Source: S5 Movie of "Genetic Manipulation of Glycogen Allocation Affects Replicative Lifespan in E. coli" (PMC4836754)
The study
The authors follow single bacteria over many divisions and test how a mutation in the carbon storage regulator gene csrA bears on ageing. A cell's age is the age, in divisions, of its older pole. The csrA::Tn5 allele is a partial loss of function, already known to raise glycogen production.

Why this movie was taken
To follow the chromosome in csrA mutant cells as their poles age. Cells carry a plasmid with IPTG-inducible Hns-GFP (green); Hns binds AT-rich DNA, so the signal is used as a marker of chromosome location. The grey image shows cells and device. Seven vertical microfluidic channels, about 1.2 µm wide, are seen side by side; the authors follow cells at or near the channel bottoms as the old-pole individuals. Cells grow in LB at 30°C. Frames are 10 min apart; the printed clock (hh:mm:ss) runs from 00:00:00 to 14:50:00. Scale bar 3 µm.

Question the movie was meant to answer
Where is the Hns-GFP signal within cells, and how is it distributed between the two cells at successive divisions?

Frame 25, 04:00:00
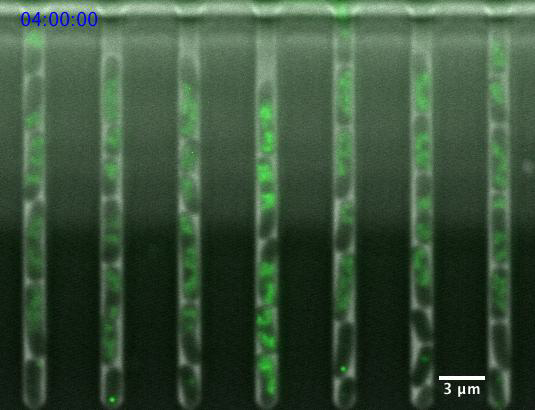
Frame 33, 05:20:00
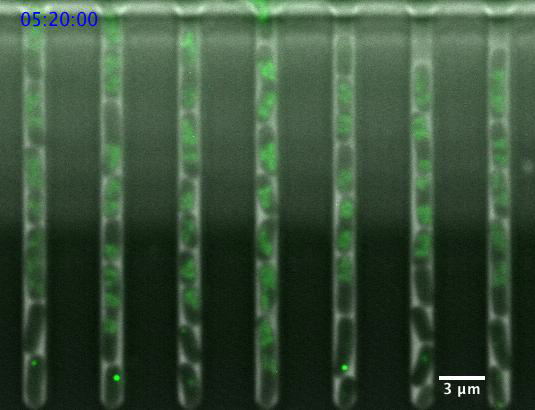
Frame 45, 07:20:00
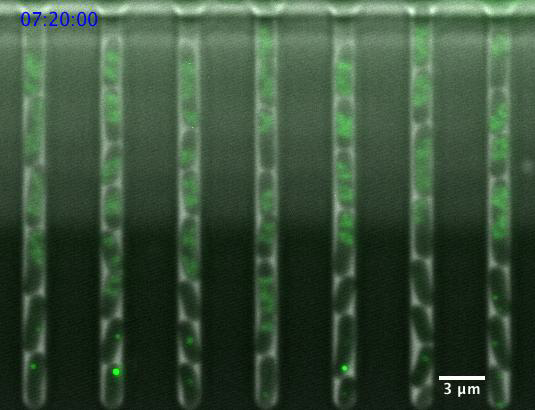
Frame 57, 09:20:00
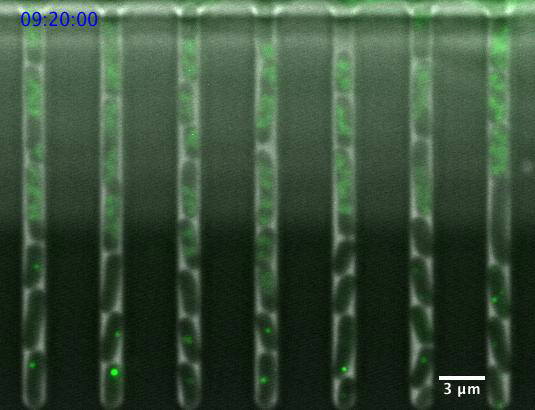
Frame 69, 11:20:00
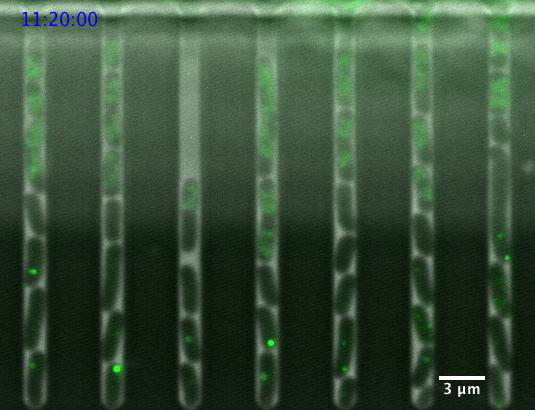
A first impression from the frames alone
Foci in nucleoid-poor cells may mark leftover plasmid rather than misfolded protein. Seen: compact foci appear after cells have darkened and slowed, and several brighten over hours, notably in the second and fourth channels. The delay after septation varies, from about an hour in the fifth channel to several hours elsewhere. Established: Hns binds AT-rich DNA and can bridge it, and multicopy plasmids can occupy nucleoid-free cytoplasm. Inference: a cell that inherited plasmid but little chromosome could keep expressing Hns-GFP and condense its plasmids into a focus. The notes favour aggregates, but this alternative explains brightening without growth and makes the focus a reporter of plasmid inheritance.

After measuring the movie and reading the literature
Some chromosome-poor bacteria gather protein into one spot
In this one movie, 9 of 21 dark old-pole bacteria formed a clear spot of a plasmid-made DNA-binding fluorescent protein, often while the whole cell brightened, but nothing in the movie shows whether the spot is plasmid DNA or clumped protein.

What cannot be answered comes first. Whether these spots contain plasmid, chromosome remnant or only protein needs a plasmid tag, a DNA stain that resolves the spot, a chaperone marker or a DNA-binding-dead Hns-GFP. None exists in this paper's data, and no other movie carries Hns-GFP.

What is seen is solid. When an old-pole csrA cell makes its last division, the green chromosome marker largely leaves it; the paper says no visible signal remains (5). Yet 9 of 21 dark cells boxed in this movie later hold one clear compact spot, 3 more hold weak ones, 2 are marginal and 7 have none (37). The image is stable (6), and spots last for tens of frames (12, 18).

Six of the nine clear-spot cells gain at least 1.5-fold in total green, up to 3.8-fold; three do not (37). In those six, the spot is not just old visible signal swept together. Because Hns-GFP is encoded on an inducible plasmid (3), continued gain suggests that plasmid was inherited and still worked. That is inference. It is supported by S3, where bottom-cell GlgA-GFP rises clearly in three channels, though it falls in others that began bright (24), and by published chromosome-free cells that express plasmid genes (34).

Retained plasmid does not put plasmid in the spot. One cell, 6C, gained more green than any other (4.1-fold) but formed only weak, multiple spots, and 2C gained 1.5-fold with none (37). So protein amount alone does not set focus formation, which weakens my own protein reading as well as any use of the spot as a simple plasmid reporter. I still lean to a self-associating protein particle: single, early-mobile spots resemble known aggregates (29), plasmid-made GFP fusions clump (30), and the channel 2 focus holds about 60% of the green of a nucleoid-bearing stretch (36), a lot for little plasmid DNA. High-copy plasmids were reported to move independently, not as one cluster (19).

Five of six tracked foci wander and then freeze (28); glycogen filling may be why, untested. Three of nine clear foci fade (37). In channel 5 signal elsewhere in the cell rises as the focus falls, but phase contrast falls too, so tilt or damage remains possible (28, 36). Reversible protein foci are known (33), so fading does not identify DNA.

Fig 4A already shows one such focus, undiscussed (4); S9 cannot resolve one (9). What is added is the count, the later gain, the fading and the freezing, in one movie. This is a new case of a familiar kind, and a caution that Hns-GFP is not purely a chromosome marker in these dark csrA cells.

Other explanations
1. Hns-bridged plasmid cluster, about 20%. For: Hns binds DNA; plasmids occupy nucleoid-free space (19); brightening suggests plasmid is present; 6C could be read as protein without clustering. Against: in PMC3902917 plasmids move as independent units rather than as one stable cluster (19); brightness. Untested.
2. Condensed chromosome remnant, about 15%. For: Hns binds it; S9 is too coarse to exclude a small spot (9). Against: 2A begins almost dark and gains 3.8-fold (37).
3. Other, including cell damage or slow fluorescence changes, about 10%. Optical or display artefact as cause of the foci is under 5%: stable image, and 7 of 21 dark cells in the same frames have none (6, 37). Fading in 5A is the part most open to tilt or damage (36).
Glycogen as the focus itself is not supported: GlgA-GFP fills stalled csrA cells (11, 13). Glycogen as the reason foci stop moving is inference.

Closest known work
Nearest: PMC4836754 (opened, 3-5), same strain and probe, focus visible in Fig 4A but undiscussed. Left as new: counts, later brightening, fading and freezing of the foci.
PMC3636022 (passages opened, 29): single diffusing IbpA-YFP aggregates, in nucleoid-bearing cells.
PMC4123723 (passages opened, 30): ASKA+ plasmid GFP fusions with polar spots interpreted as aggregation plus nucleoid occlusion; Hns not included, and I did not confirm that the present plasmid is ASKA.
PMC2957392 (passages opened, 33): reversible soluble foci of a plasmid-made fusion; different protein.
PMC3902917 (passages opened, 19): high-copy plasmids in nucleoid-free space, moving independently.
PMC7104398 (passages opened, 34): chromosome-free cells go on expressing plasmid genes; no Hns.

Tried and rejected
Pure condensation of visible green: rejected in 6 of 9 strong-focus cells, not in 2B, 3B or 7B (37). Stage drift: none (6). Focus as universal mark of dark cells: rejected, 7 of 21 have none (37). Brightening as specific to focus cells: rejected, 6C and 2C also gain (37). My earlier statement that focus-free cells show little or no rise was too broad: 2C x1.5, 1B x1.4, 6D x1.3. My earlier statement that S3 shows stalled cells gaining was also too broad: bottom boxes in channels 2, 3 and 6 gain clearly, channel 1 slightly (28 to 38), channels 4 and 7 fall from a bright start and channel 5 fades (24). S4 as a clean negative: withdrawn (37). Proven dissolution in 5A: not claimed (36). Ten searches found no report of Hns-GFP foci in chromosome-less cells.

